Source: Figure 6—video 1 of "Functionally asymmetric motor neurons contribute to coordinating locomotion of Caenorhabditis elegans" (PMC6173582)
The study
The authors use optogenetics, behaviour and calcium imaging to ask what the AS class of cholinergic ventral cord motor neurons does in locomotion and how it communicates with premotor interneurons, including AVA (backward locomotion) and AVB (forward locomotion).

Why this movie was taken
It is from experiments testing AVA-to-AS signalling. The worm expresses the light-gated cation channel ChR2 in AVA and the calcium sensor GCaMP6 (brighter when calcium rises) in AS neurons; expression also remains in some head and tail cholinergic neurons. It was raised with all-trans retinal, which ChR2 needs. Such worms were immobilised on agar pads with beads. Blue light (470 nm, 1.2 mW/mm2) depolarises AVA; the label reads "Blue light on" in the first and last frames. Single panel, false colour, apparently dark blue (low) through red to yellow-white (high); no colour key, scale bar or clock. Playback is stated as 3x speed (75 f/s); the methods give 20 fps acquisition. Which neurons and body region are shown is not stated.

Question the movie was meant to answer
Does the calcium signal in AS neurons change while AVA is photostimulated, and if so, where and when?

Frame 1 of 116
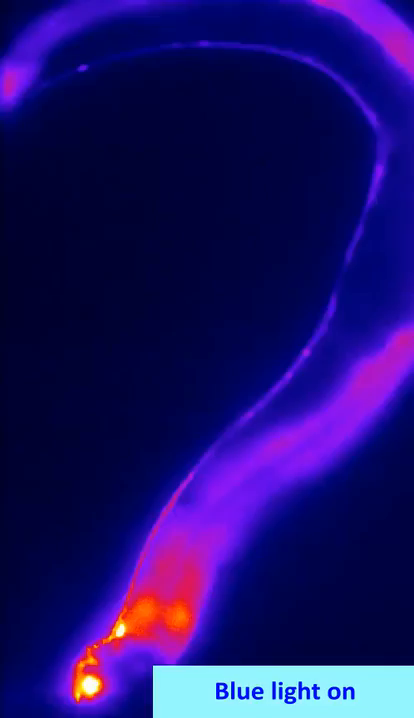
AVA is a pair of command interneurons for backward locomotion. Their cell bodies sit in the head and their axons run the length of the ventral nerve cord, where the wiring diagram shows them contacting AS motor neurons. The AS cells have ventral somata, send commissures to the dorsal side and release acetylcholine onto dorsal body wall muscle. Here blue light opens ChR2 in AVA, and GCaMP6 should brighten if that depolarisation passes to AS neurons and raises their calcium.

At the start, the immobilised worm lies in a curve, with a thin, beaded nerve cord glowing weakly along one edge of its body. The brightest somata and short processes cluster at one tapering end, probably the tail ganglia. Many of these are probably residual cholinergic neurons, but the most posterior AS cell, AS11, also sits in the preanal ganglion [PMC5498135], so one of them could be AS. Their brightness may reflect sensor expression as much as calcium, and the two brightest are already at or near the display ceiling, so they could hardly show a rise. The broad, hazy glow inside the body is probably gut autofluorescence.

The cord signal is low, and no AS soma can be confidently identified along it. The light is already on, so the frame catches the cord at or after stimulus onset, not a certain unstimulated baseline. Any AVA-driven response must appear as later brightening of the cord relative to this state.

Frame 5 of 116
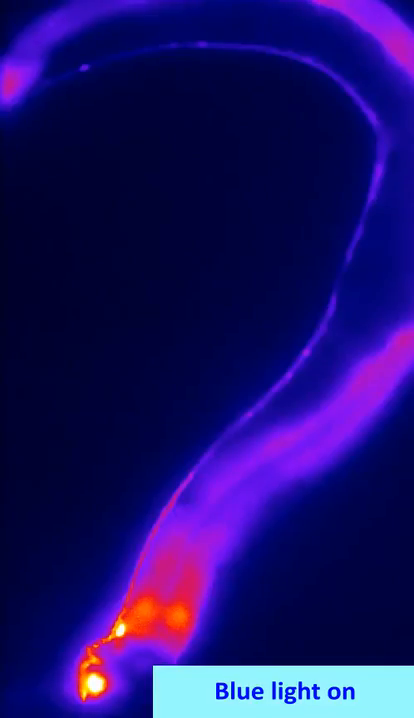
AS neurons show no clear calcium response yet. The cord keeps the same weak, beaded GCaMP6 signal along its length, with no spot or stretch brightening beyond frame-to-frame flicker. ChR2 opens within milliseconds, so AVA is probably already depolarised. However, calcium must still build up in the AS cells and bind GCaMP6, which typically takes tens to hundreds of milliseconds. An early lag would therefore look like this, and so would weak drive onto AS; these few frames cannot tell them apart, because the true interval per frame is uncertain.

The one steady change is mechanical: the brightest soma, at the probable tail tip, shifts slightly toward the rest of the body while the neighbouring bright soma stays put. The tip is probably flexing a little, through residual muscle activity or relaxation on the pad. The tail cells stay bright throughout, which fits strong sensor expression or high resting calcium.

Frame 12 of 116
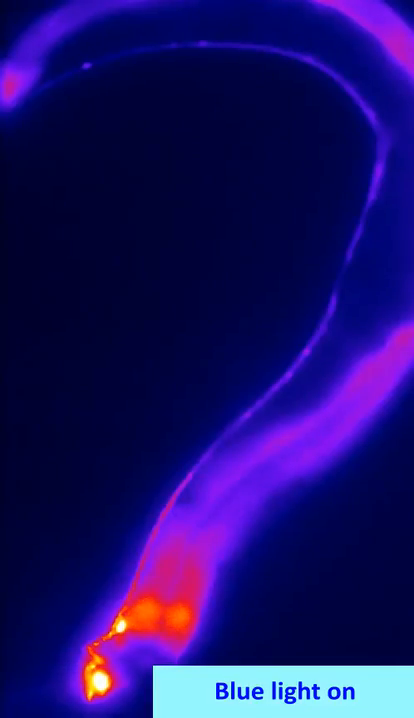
AS neurons along the cord still show no clear calcium response to AVA depolarisation. The beaded neurites keep their weak GCaMP6 signal from the tail base around the bend, and no wave or local brightening travels along them. A short lag after light onset becomes a somewhat less likely explanation, but weak AVA drive, or a calcium rise that builds slowly in somata not yet resolved here, would look the same.

What changes is mechanical. The tip soma keeps shifting toward the body, and now the bright soma where the cord meets the probable tail ganglia moves slightly headward too, while the two hazy round bodies beside it slide away from the cord. The tail is probably flexing through residual muscle activity or relaxing on the pad. That soma does not brighten measurably, but it is already close to the display ceiling, so its steady look cannot exclude a calcium rise there. Neither hazy body gains appreciably.

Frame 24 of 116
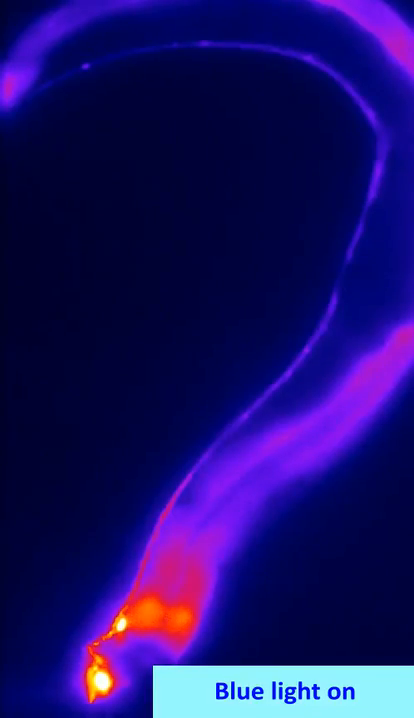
AS neurons still show no convincing calcium rise while AVA is under blue light. The beaded cord holds its weak GCaMP6 signal from the tail base around the bend, and nothing travels along it. Only at the very end do two spots, at the bend and a little headward of it, edge up by roughly a tenth or less above their surroundings, too little to call a response from this interval alone. About a second of film has passed, long enough for GCaMP6 to report a strong, fast input. A simple sensor lag is therefore harder to argue, although weak drive or a slow build-up remains possible.

The bright soma at the tail base barely moves and does not change, but it is near the display ceiling. The two hazy round bodies beside it slide slightly away from the cord. They are probably internal tissue, perhaps hindgut or the posterior gut, shifting as the tail flexes, so this is movement rather than neuronal signalling.

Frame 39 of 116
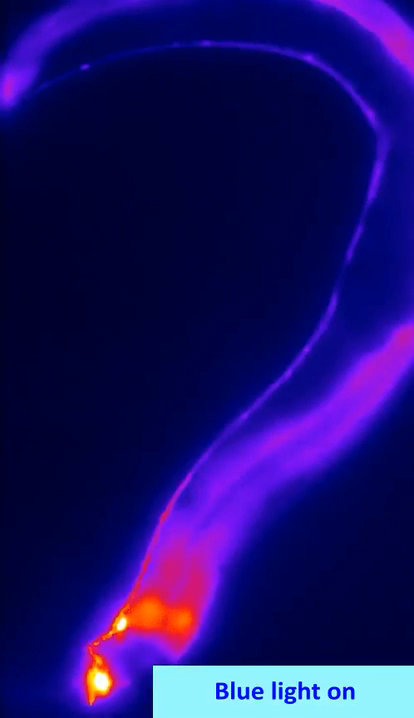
AS neurons now probably begin to raise their calcium. GCaMP6 brightens at a few discrete spots on the cord while the neurite between them does not: one just ahead of the tail and two at and beyond the bend each gain about 13 to 18 per cent above their surroundings. The gains are small, but they build over many successive frames rather than flickering. The spots are compact and spaced along the cord, as AS somata are, although large varicosities remain possible. Roughly 1.6 to 1.8 seconds of film have passed, so this is a slow onset, more like input summing over time than one fast synaptic jump.

Two other beads on the stretch between tail and bend do not join in and are slightly dimmer than at the start, so illumination has not risen overall.

The tail ganglion somata stay bright and near the display ceiling, so they cannot report a change. The tip soma settles very slightly back, so the earlier tail flexion has stopped and is perhaps relaxing. The neighbouring soma and hazy internal tissue move little, so motion confounds the signal less.

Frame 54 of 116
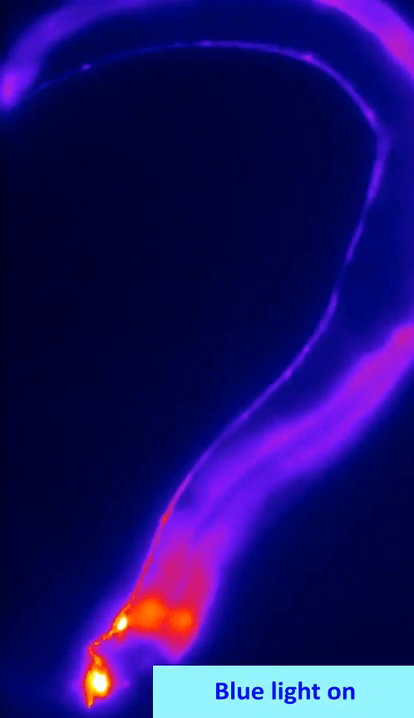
AS calcium keeps climbing under sustained AVA illumination, still only at separate spots. The spot just ahead of the tail and the one headward of the bend each gain another quarter or so above their surroundings, rising steadily through the interval rather than appearing in one frame. A spot midway between tail and bend starts to rise near the end. The one at the bend pauses. This staggered timing suggests that individual AS cells take up the drive at different rates, if the spots are AS somata, and nothing travels along the cord from one to the next.

The tail somata and hazy internal tissue hold almost still, while the spot just ahead of the tail slides very slowly tailward as it brightens. Movement is therefore unlikely to explain gains this steady at sites this far apart.

Roughly 2.2 to 2.4 seconds of film have passed. ChR2 current typically falls from its peak to a lower plateau under steady light, so calcium is probably accumulating while AVA is held at moderate depolarisation.

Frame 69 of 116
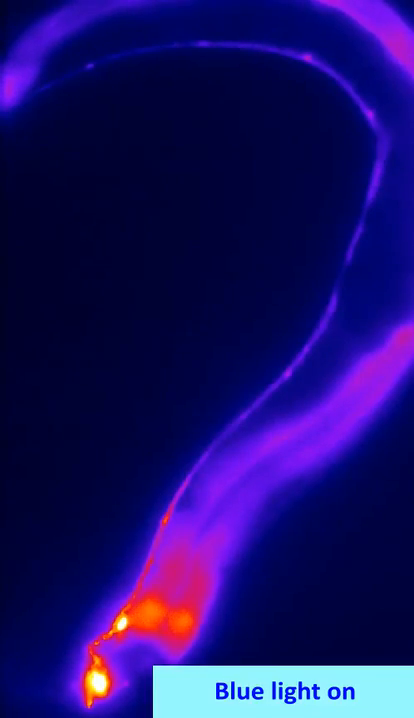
AS calcium goes on rising, and more of the cord's spots now take part. The spot just ahead of the tail keeps brightening, by about a fifth above its surroundings; a fainter neighbour nearer the tail base, the spot midway to the bend and the two at and beyond the bend gain roughly 10 to 16 per cent. The spots stay compact while the neurite between them changes little. Sharper focus alone would be expected to make spots and neurite crisper together, so calcium rises in somata are the better reading, with focus contributing at most a little.

The bead at the far end of the visible cord does not rise. It slides slightly along the cord, probably from residual body movement, while the tail-base soma and neighbouring tissue hold nearly still and equally bright. About three seconds of film have passed, so AVA drive reaches these cells as a slow, sustained rise rather than a brief transient.

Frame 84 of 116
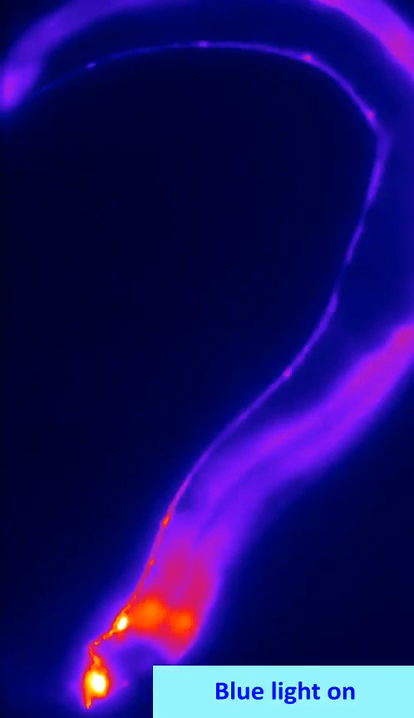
The AS response spreads to another site and continues at the rest. A spot well headward of the bend, flat for most of the film so far, now brightens by about a sixth above its surroundings. The pair just ahead of the tail, the spot midway to the bend and the two at and beyond the bend gain another 8 to 14 per cent. Six spots are therefore rising together, although they started at different times. Their order does not follow position along the body: the midway spot started after sites on both sides of it, which argues against a wave and for cells charging separately under shared AVA drive.

The spots are compact and spaced at intervals, as AS somata are along the ventral cord. The neurite between them is nearly unchanged, perhaps because the calcium rise is larger in somata or because many processes overlap there.

The tip soma drifts slightly, while the tail-base soma and gut glow stay equally bright, giving no sign of a general rise in signal.

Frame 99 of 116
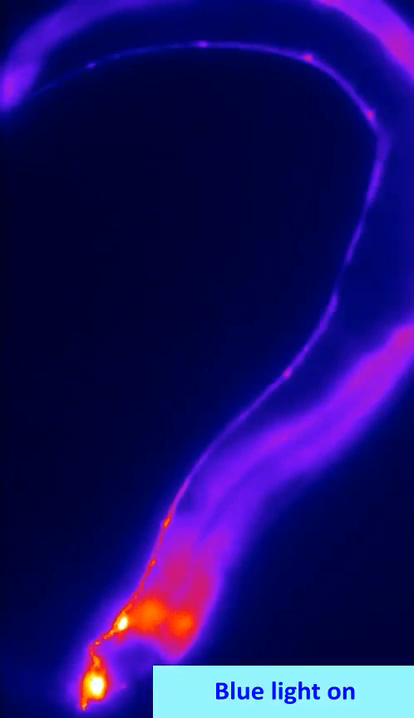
AS calcium approaches a plateau. The spots along the cord still gain, mostly by 5 to 10 per cent, with the late one headward of the bend gaining somewhat more, but the climb is clearly slowing. A levelling response under continued light is what AS cells would show if calcium entry driven by AVA came into balance with extrusion, or if ChR2 current had settled to its steady level. The strongest spots now stand about twice as far above their surroundings as in the opening frames. The tail-base soma and gut glow do not share this gain.

The tail tip swings slightly, with its soma and the thin process beyond it moving together, while the tail-base soma and neighbouring tissue stay put. This is probably residual flexing on the pad. Roughly four seconds of film have passed, so the response takes seconds to mature rather than tracking light onset.

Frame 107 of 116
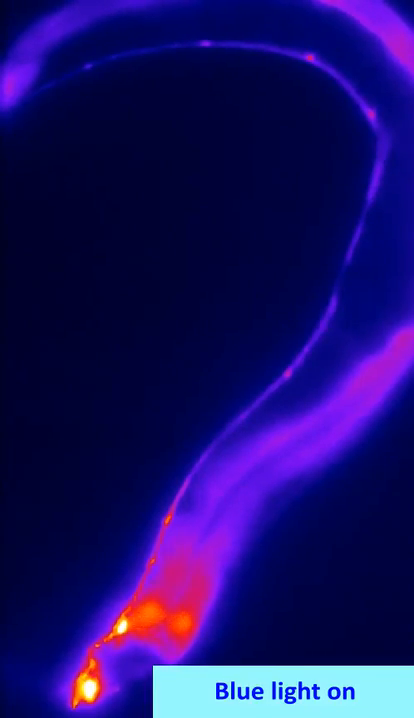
The AS neurons hold the calcium level they have reached. The cord spots stay bright, with one just ahead of the tail slipping back slightly and the one headward of the bend edging up, and the neurite between them stays dim. Continued AVA illumination is therefore sustaining the response rather than building it.

The new change is mechanical. The tail tip swings farther toward the side carrying the cord, taking its bright soma with it. In the later part of the interval, the tail-base soma, which had been still, shifts tailward while the spots ahead of it edge headward, so this stretch of cord lengthens. Beyond the bend, the two farthest spots also separate slightly. Uneven muscle contraction or relaxation against the pad probably causes this. AS neurons excite dorsal muscle, so raised AS calcium could contribute by stretching the ventral side. However, the tip bends toward the cord, which is presumably ventral and so the opposite way to a dorsal pull, and the movement comes with no new calcium rise. Renewed motion also makes tiny brightness differences near the tail less trustworthy.

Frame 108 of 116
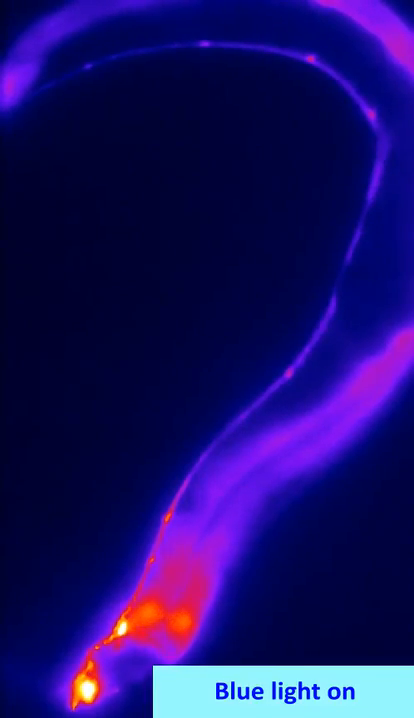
The AS neurons hold their raised calcium through this single-frame step. The cord spots keep their brightness and the neurite between them stays dim, so the response neither grows nor collapses while AVA stays illuminated.

The mechanical change continues in the same direction. The two spots just ahead of the tail and the one midway to the bend edge headward, while the tail-base soma slips slightly tailward and the tip soma swings a little farther toward the cord side. The cord just ahead of the tail therefore keeps lengthening, by a very small amount. The hazy internal tissue beside the soma moves less, so the cord and body wall are probably sliding relative to the gut or hindgut rather than the whole tail drifting. Local muscle relaxation or a weak contraction elsewhere could do this. With AS calcium steady across the step, the movement cannot be assigned to AS output.

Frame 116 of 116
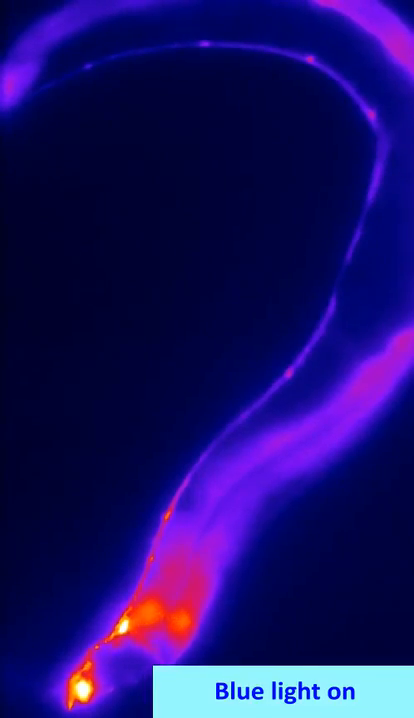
The AS neurons end the movie with calcium still raised at separate cord spots. They stay well above their opening level, though some, such as the one headward of the bend, slip by several per cent from their peak. The neurite between them stays dim, and no cord-wide wave has appeared.

The tail keeps bending. The tip soma swings steadily toward the cord side, but the tail-base soma now reverses and edges headward with the two spots ahead of it. That cord stretch therefore shifts as a unit instead of lengthening further, while the link between tail base and tip opens out. Residual muscle activity or passive relaxation on the pad probably drives this.

About five seconds of film have passed under blue light. The sustained rise is what excitatory AVA-to-AS drive would produce, directly or through other neurons, but the clip alone does not prove it. Blue light excites GCaMP6 as well as ChR2, so the first frame may already contain some response, and the light itself could act on the worm; no-retinal controls measured soma by soma would settle both.

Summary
AVA interneurons run the length of the ventral nerve cord and contact cholinergic AS motor neurons, which excite dorsal muscle. Here ChR2 depolarises AVA while GCaMP6 reports AS calcium. Frame 1 is already illuminated. Fourteen of the 116 frames are exact repeats, so the clip spans about 5.1 s at 20 fps, or 4.6 s at the 25 fps implied by 75 f/s and 3x playback.

For about the first second the cord is nearly flat. Then separate spots brighten: two ahead of the tail and two at and beyond the bend from about frames 20–30, one midway between tail and bend from about frame 54, and one farther headward from about frame 67. They climb smoothly, flatten by about frame 100 and stay raised to frame 116, while the neurite between them changes little. The spots are probably AS somata. The bright tail cells are probably mostly residual non-AS neurons, though AS11 also lies in the preanal ganglion [PMC5498135]. The tail tip flexes toward the body, then swings toward the cord side.

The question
Yes: calcium rises slowly at six discrete sites, probably AS somata, while AVA is illuminated. Their brightness above the surroundings increases by about 1.4 to 2.3 times, in display units. Half of the rise is reached at about 2.2–2.5 s at the earliest sites and 3.3–3.7 s at the latest. The gut glow does not rise with them, which argues against a general increase in illumination; the saturated tail somata cannot report. The spots do not narrow as they brighten, and three other beads fade, so focus is not a good general explanation. No wave travels along the cord. Without a pre-light baseline, light-off period or no-retinal control here, true onset and dependence on AVA are not established. In the paper's companion clip with ChR2 in AVB, discrete cord spots also brighten gradually under light, so the pattern is not unique to AVA.

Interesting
1. The sites start at different times and not in order along the body, and three beads, including the one at the far end, fade by about a fifth to a third, mostly in the first half. AS cells may receive different AVA drive, and the fading beads may be varicosities, other cells or bleaching neurites. Confidence is high that the timing differs, low on the cause. A nuclear AS marker and a calcium-insensitive red reference would separate these.

2. The rise takes seconds. AVA excites A-type motor neurons through acetylcholine, amplified by gap junctions that pass current only back toward AVA [PMC5364397]; whether AS cells are driven the same way is not shown here. A slow climb could reflect summed weak input, recruitment through the circuit or slow calcium build-up in somata. Confidence is low to moderate. Recording across light onset and offset, with AVA release or gap junctions disrupted, would test it.

3. The tail tip reverses its swing and moves most after AS calcium has levelled off, bending toward the cord side rather than away as dorsal contraction would predict. I am confident of the movement, not its cause. Imaging muscle calcium alongside AS calcium, with no-retinal and AS-silenced worms, would show whether AVA–AS output contributes.

